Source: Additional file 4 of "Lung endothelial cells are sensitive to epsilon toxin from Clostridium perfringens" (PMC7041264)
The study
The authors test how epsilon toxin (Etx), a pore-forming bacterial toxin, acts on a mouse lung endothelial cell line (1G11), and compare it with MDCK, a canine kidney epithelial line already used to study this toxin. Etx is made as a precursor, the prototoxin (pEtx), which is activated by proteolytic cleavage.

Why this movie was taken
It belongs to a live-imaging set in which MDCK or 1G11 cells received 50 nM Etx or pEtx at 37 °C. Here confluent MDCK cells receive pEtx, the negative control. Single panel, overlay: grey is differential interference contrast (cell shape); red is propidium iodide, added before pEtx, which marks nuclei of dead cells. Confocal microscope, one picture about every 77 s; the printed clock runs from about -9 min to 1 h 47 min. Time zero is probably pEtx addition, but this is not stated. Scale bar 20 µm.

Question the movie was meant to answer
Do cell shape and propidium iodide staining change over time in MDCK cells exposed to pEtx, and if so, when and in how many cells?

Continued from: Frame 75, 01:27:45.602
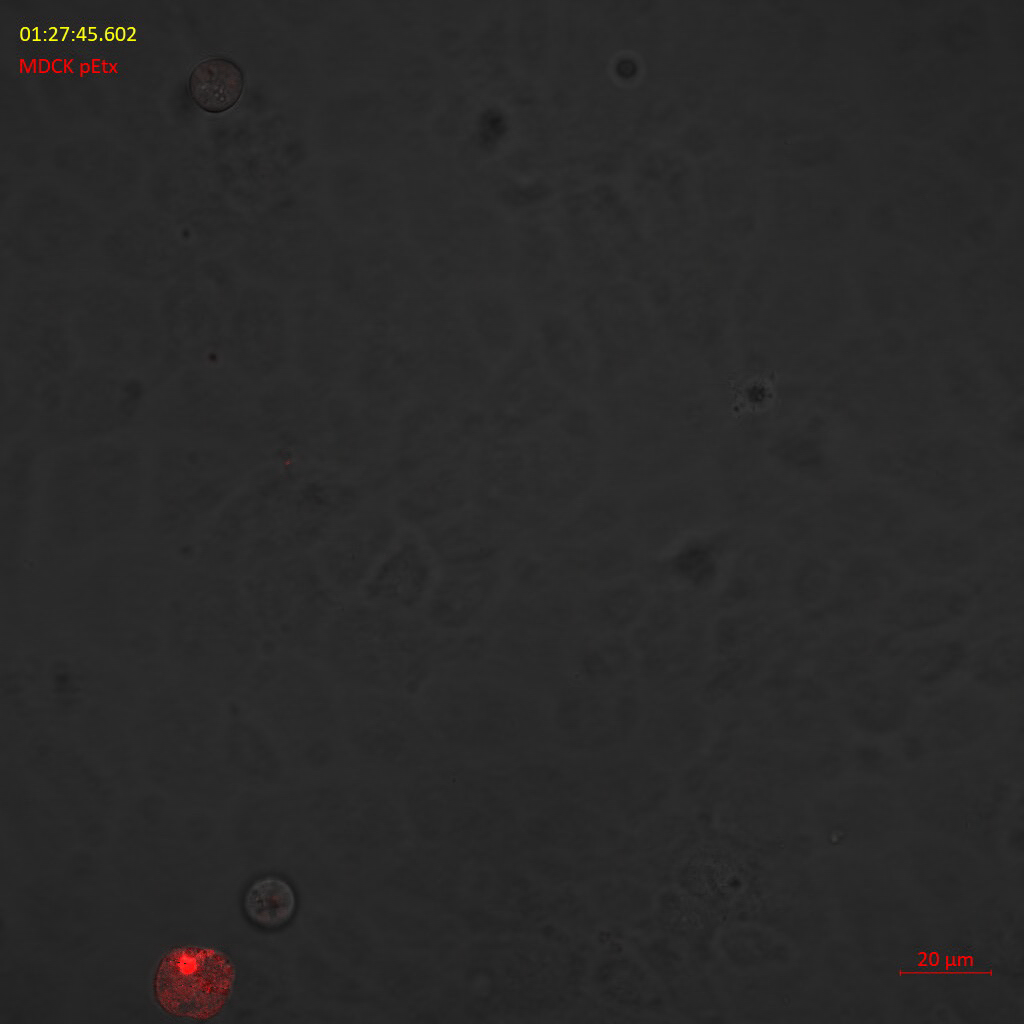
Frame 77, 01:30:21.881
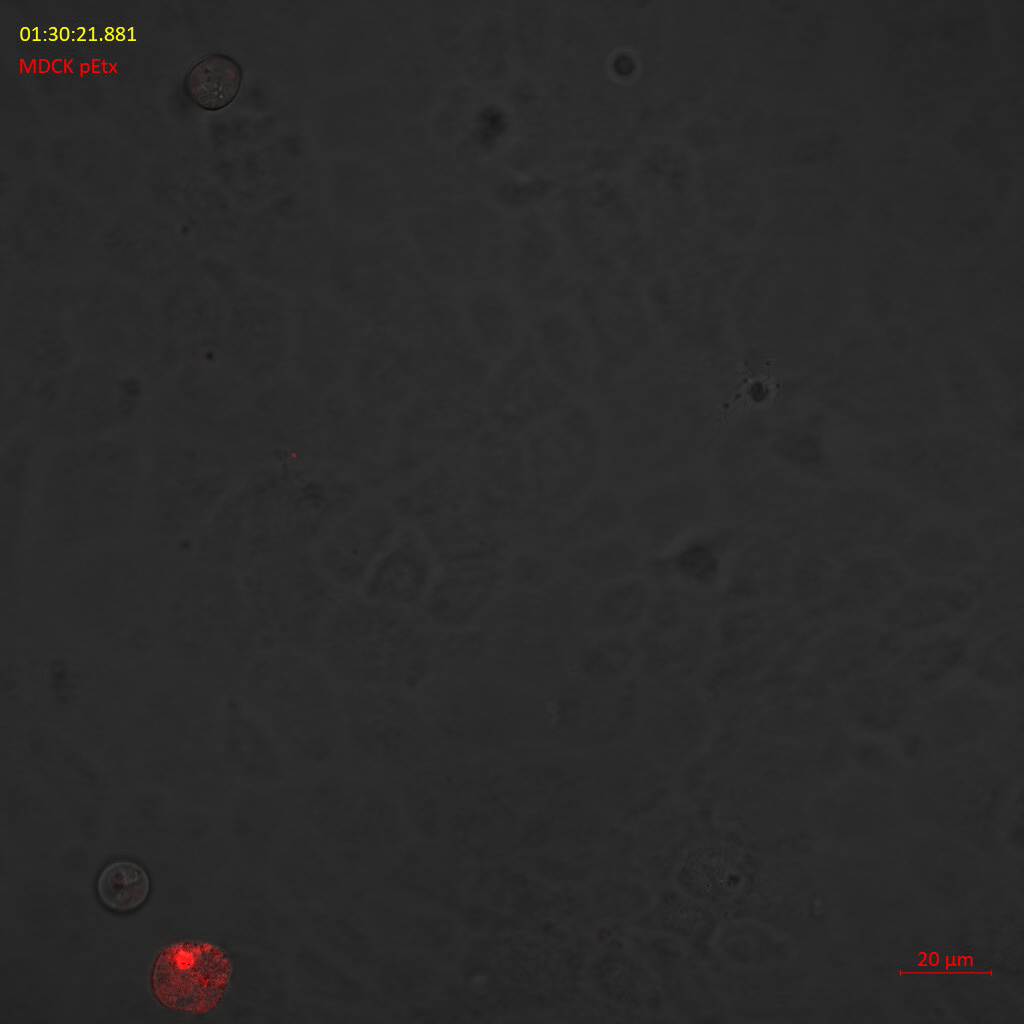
The epithelium stays sealed at 90 minutes: no nucleus in the sheet takes up propidium iodide, and the sheet shows no swelling. The cell near the central junction looks more oval, but its size hardly changes, so a small focus shift is likelier than rounding. The prototoxin still shows no lytic effect.

The loose cell travels about 28 µm leftward in the first 78 seconds, then only about 5 µm, close to the 4 µm expected from diffusion. It has not visibly touched the dead cell, so the flow has probably weakened, or the cell has begun to rest on the sheet. Its granules and faint dye patches change arrangement within a round outline of constant size, probably because it rolls or its focal depth changes. The dye does not flood it.

The compact dark core right of centre, left by the cell that contracted and blebbed, now trails a thin beaded strand up to about 15–18 µm long. It is probably membrane drawn out as the dead remnant breaks up or is tugged, and it excludes the dye. The dead cell and upper-left sphere shift by only about 1 µm, unchanged.

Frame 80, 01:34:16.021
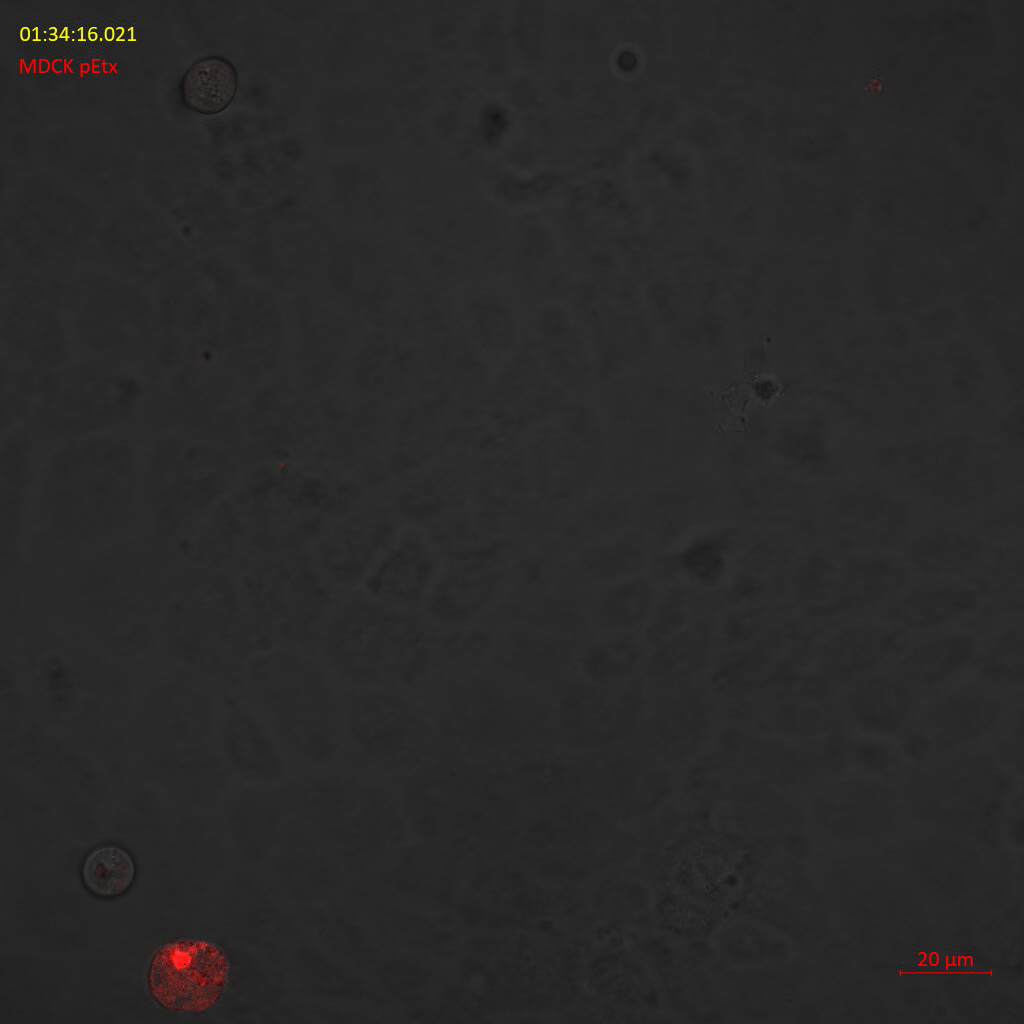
The epithelium stays sealed at 94 minutes: no nucleus in the sheet fills with propidium iodide, and the polygonal cells around the central junction keep their size, with one neighbour's border now clearer. The prototoxin still produces no visible lysis.

The blebbed remnant right of centre, a dark core about 4–5 µm wide, sends out several thin, beaded strands over about 10–15 µm, and they change arrangement from one image to the next. They exclude the dye and no neighbouring cell swells. They are probably membrane strands and small vesicles from a cell that is breaking up after leaving the sheet; small microbes feeding on it are a less likely alternative.

The loose cell moves about 5, 3.5 and 1 µm per interval, within what diffusion predicts, so flow has probably ceased at its height or it is settling onto the sheet. It keeps its size and does not flood with dye. A faint stained fleck at the upper right is probably floating debris. The dead cell and upper-left sphere are unchanged.

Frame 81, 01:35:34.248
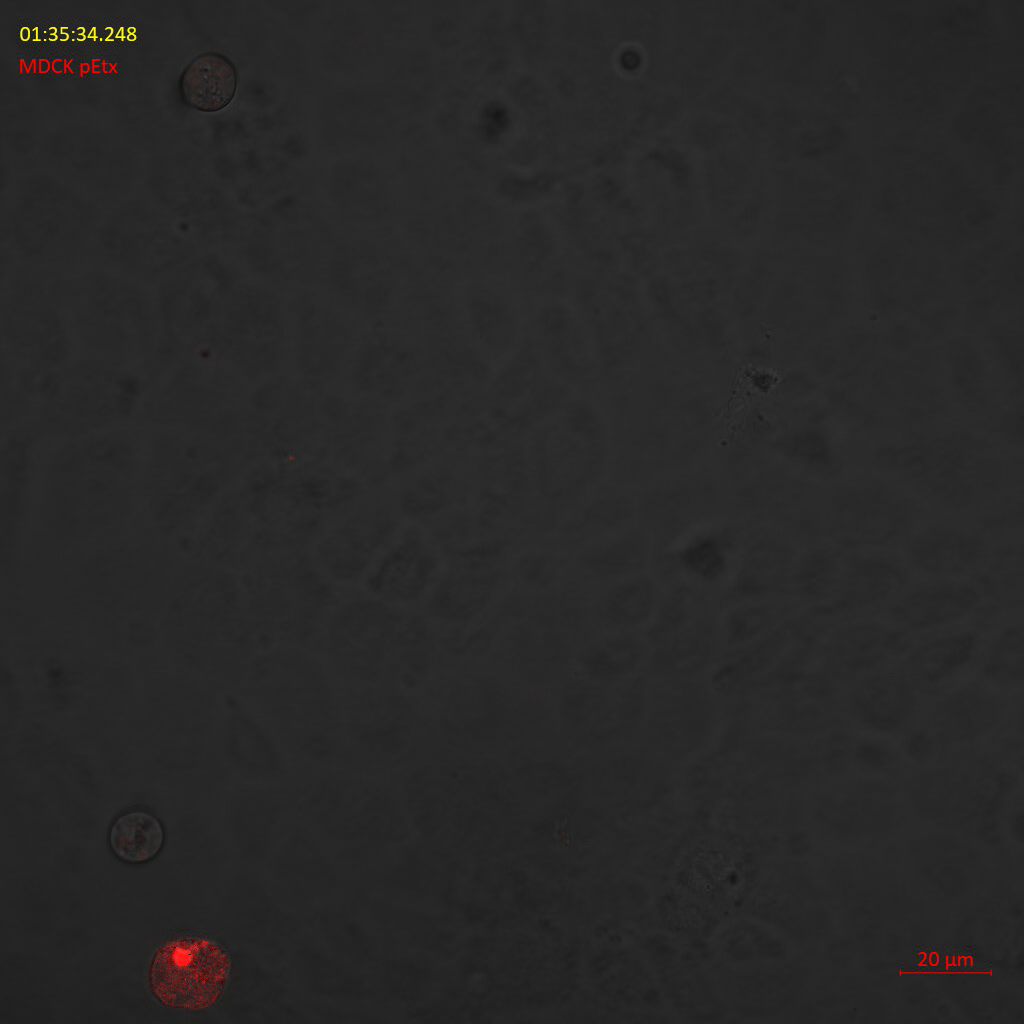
The epithelium stays sealed at almost 96 minutes: no nucleus in the sheet takes up propidium iodide, and the cells around the central junction keep their borders and size. The prototoxin still produces no visible lysis.

The loose cell reverses course, travelling about 10 µm up and to the right, away from the dead cell. That exceeds the roughly 4 µm expected from diffusion, so weak flow has probably returned in a new direction, and my suggestion that the cell was settling firmly onto the sheet now looks wrong. Its granules and faint dye patches are rearranged inside an outline of unchanged size, so it probably rolls as it goes, without flooding with dye.

The strands from the dead remnant right of centre straighten and point the other way from the loose cell's path, with small beads along them and at their tips, while the core shifts by about 2 µm. They still exclude the dye. The faint fleck at the upper right has gone, as floating debris would. The dead cell and upper-left sphere stay attached and unchanged.

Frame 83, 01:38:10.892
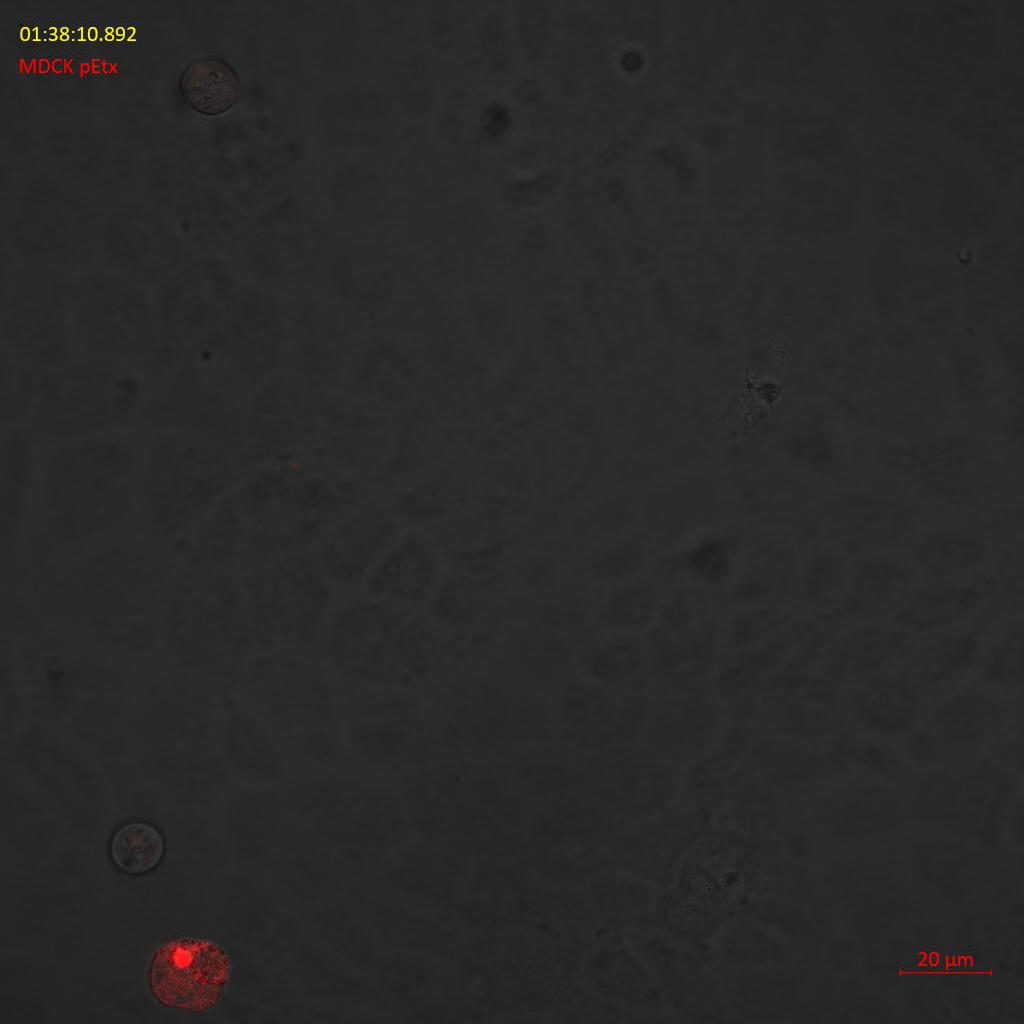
The epithelium stays sealed at 98 minutes: no nucleus in the sheet takes up propidium iodide, and the polygonal cells around the central junction keep their borders and size. The prototoxin still produces no visible lysis.

The loose cell moves about 3.5 µm toward the dead cell, then about 2 µm partly back. Both steps fit diffusion, so the flow suggested last time was brief or has weakened. Its granules and faint dye patches again change places inside an outline of constant size, so it probably keeps rolling and is not firmly attached. The dye still does not flood it.

The dark remnant right of centre creeps about 2–3 µm downward in two similar steps, while the upper-left sphere and dead cell shift by 1 µm or less. Its beaded strands draw closer to the core. It is therefore probably only loosely held to the sheet, as a cell corpse that has already been pushed out would be. A small unstained body appearing at the upper right is probably floating debris. A stained speck left of centre dims, probably through focus.

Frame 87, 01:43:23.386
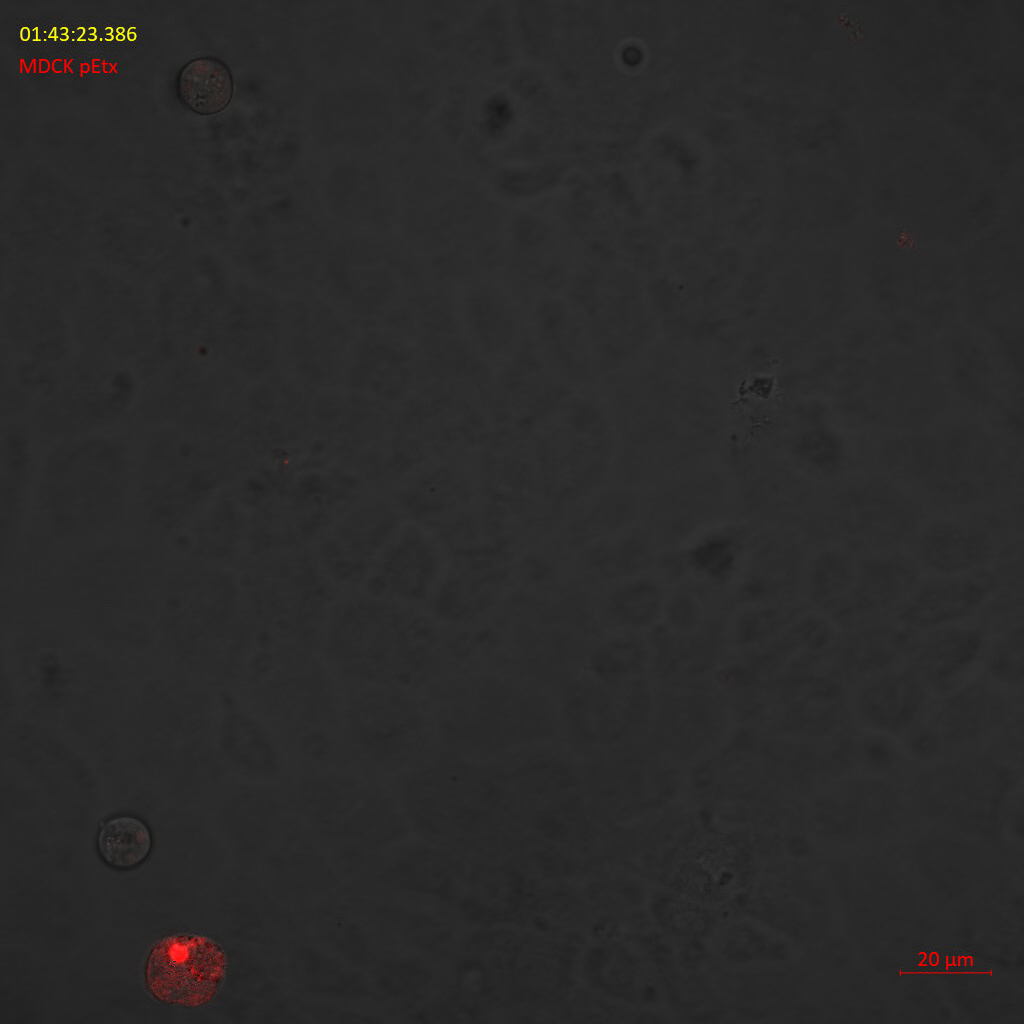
The epithelium stays sealed at 103 minutes: no nucleus in the sheet fills with propidium iodide, and no further cells visibly swell or bleb. The border near the central junction is fainter, but the cell keeps its size, so focus is the likelier cause. Prototoxin still gives no visible sign of lytic pores.

The loose cell takes steps of about 3–5 µm in changing directions and ends only about 3 µm from its start, so diffusion alone explains its motion. Its granules and faint dye patches keep rearranging without flooding, as if it rolls freely.

At the upper right, the small body I called unstained is probably the same one that now shows faint, intermittent dye, so it may be a weakly stained fragment bobbing through focus. It moves about 10 µm at first, then 3–5 µm per interval. The dead remnant right of centre becomes angular, with short strands still attached and no clear dye, but has stopped creeping separately, shifting only about 1 µm, like the dead cell and upper-left sphere.

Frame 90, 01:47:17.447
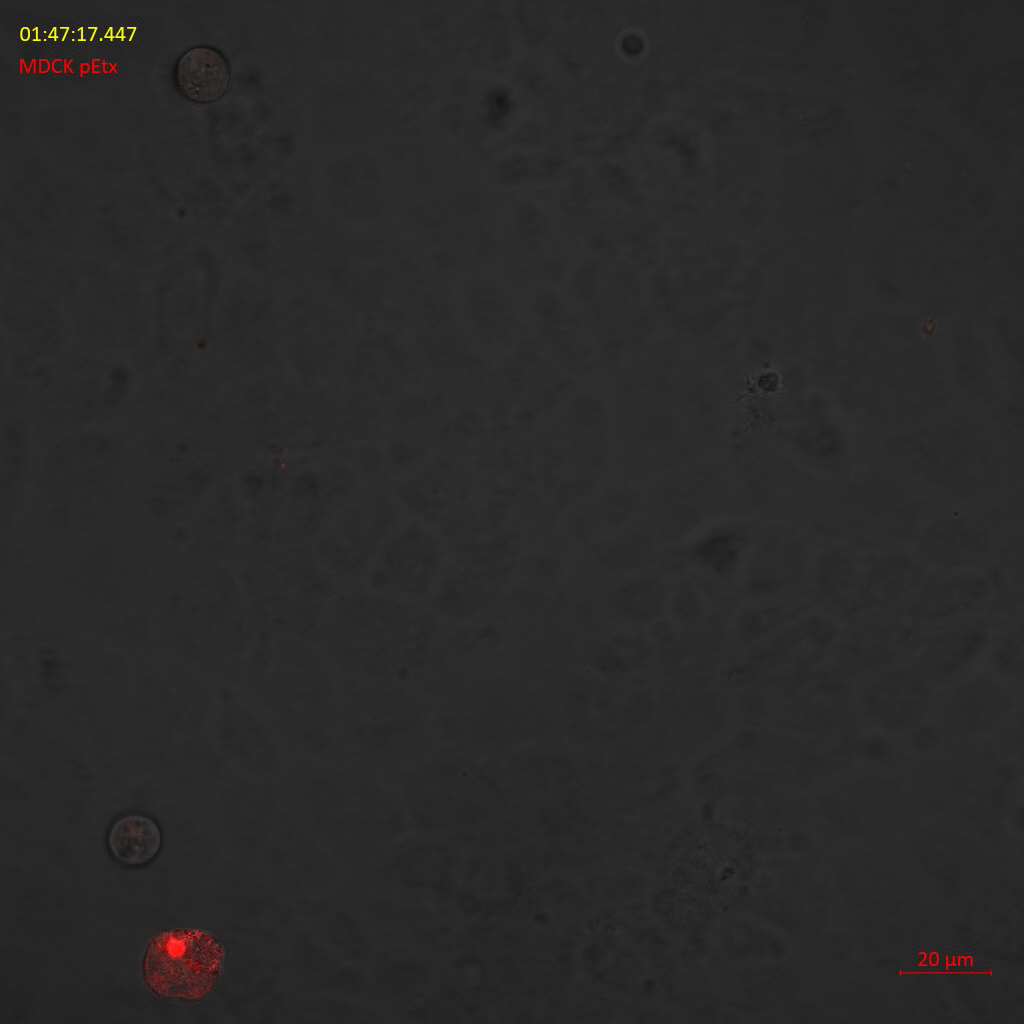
The epithelium reaches 107 minutes still sealed: no nucleus in the sheet visibly fills with propidium iodide, and the cells keep their polygonal outlines without general swelling or blebbing. The answer for this control is therefore no widespread shape change or dye entry, as expected if uncleaved prototoxin cannot assemble pores and these cells activate little of it. Two single cells were probably lost from the sheet without filling with dye: the one now seen as the upper-left sphere and the one reduced to the dark remnant right of centre. The movie does not show whether prototoxin bound. The focal plane now favours bodies above the sheet, so a weakly stained nucleus below could be missed.

The loose cell moves only about 1–4 µm per interval, within diffusion, and its granules and faint dye patches keep turning. The upper-right fragment travels about 20 µm, also near what diffusion predicts.

The remnant looks rounder and shifts about 2 µm rightward unlike its surroundings, so its creep had only paused. The upper sheet and its sphere shift about 2 µm, the dead cell about 1 µm, suggesting drift plus slight creep; neither swells.

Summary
MDCK cells form a junction-sealed epithelium that controls its ions and volume. In other work, active epsilon toxin assembles pores in their membranes; ions and water then cross, and the cells swell and die. Uncleaved prototoxin may bind but is inactive [PMC3140917].

At -9 min, propidium iodide marks only about twenty small remains, plus the edge of a larger dead cell. After time zero, probably prototoxin addition, the sheet shows no wave of swelling or blebbing. Polygonal borders become clearer by 26 min and remain recognisable until 107 min. Most early stained remains dim by 26 min as focus rises.

Two single cells probably leave the sheet. Right of centre, a granular cell outline tightens from about 13 to 7 µm between about 3 and 13 min, blebs by 37–39 min, and ends as a 4–5 µm core with beaded strands. In the upper left, a cell area contracts from 12 min, and a sphere grows from it to 10–11 µm between 30 and 34 min, then stays, faintly stained. Stained fragments and a loose cell drift above. None of this spreads.

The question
In the sheet, I saw no widespread shape change and no healthy-sized nucleus newly filling with propidium iodide through 107 min: zero new dye-positive nuclei. Shape changed clearly in two cells, from about 3 and 12 min, by contraction and rounding rather than general swelling. The cell at the lower edge was stained before time zero.

The movie argues clearly against widespread lysis. In the companion active-toxin movie, more than 40 stained bodies appear by about 41 min and about 70 by 46 min; here there is only the one old dead cell. But focus moved, so a faint nucleus or subtle swelling could be missed, and neither binding nor the addition itself is visible.

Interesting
1. Two cells are probably extruded, one fragmenting, one rounding up whole. Confidence is fairly high that cells contract and round up at the surface, low on the cause. MDCK sheets normally extrude crowded live cells and some apoptotic ones [PMC12571905], so prototoxin need not be involved; the rising focus also makes surface events easier to see. Test with labelled junctions, a caspase-3 reporter, z-stacks and extrusion counts in untreated sheets.

2. The sheet, or material on it, creeps unevenly. From 26 to 107 min, several left-hand features move left and right-hand ones right by roughly 5–17 µm, and most also move upward. Stage drift alone cannot spread them apart. Tissue spreading or doming, when MDCK cells pump fluid beneath themselves, is possible. The divergence is fairly sure, the cause a guess. Test with fixed beads and z-stacks.

3. The upper-left sphere and the loose cell, each about 11–12 µm wide, keep faint, patchy dye without flooding, the sphere for over an hour. They may be partly permeable, dying slowly or autofluorescent. The old dead cell stays about 18 µm wide while its upper part dims by about a quarter after 26 min, through focus, bleaching or loss of nucleic acid. Test with calcein, annexin V and a no-dye control.

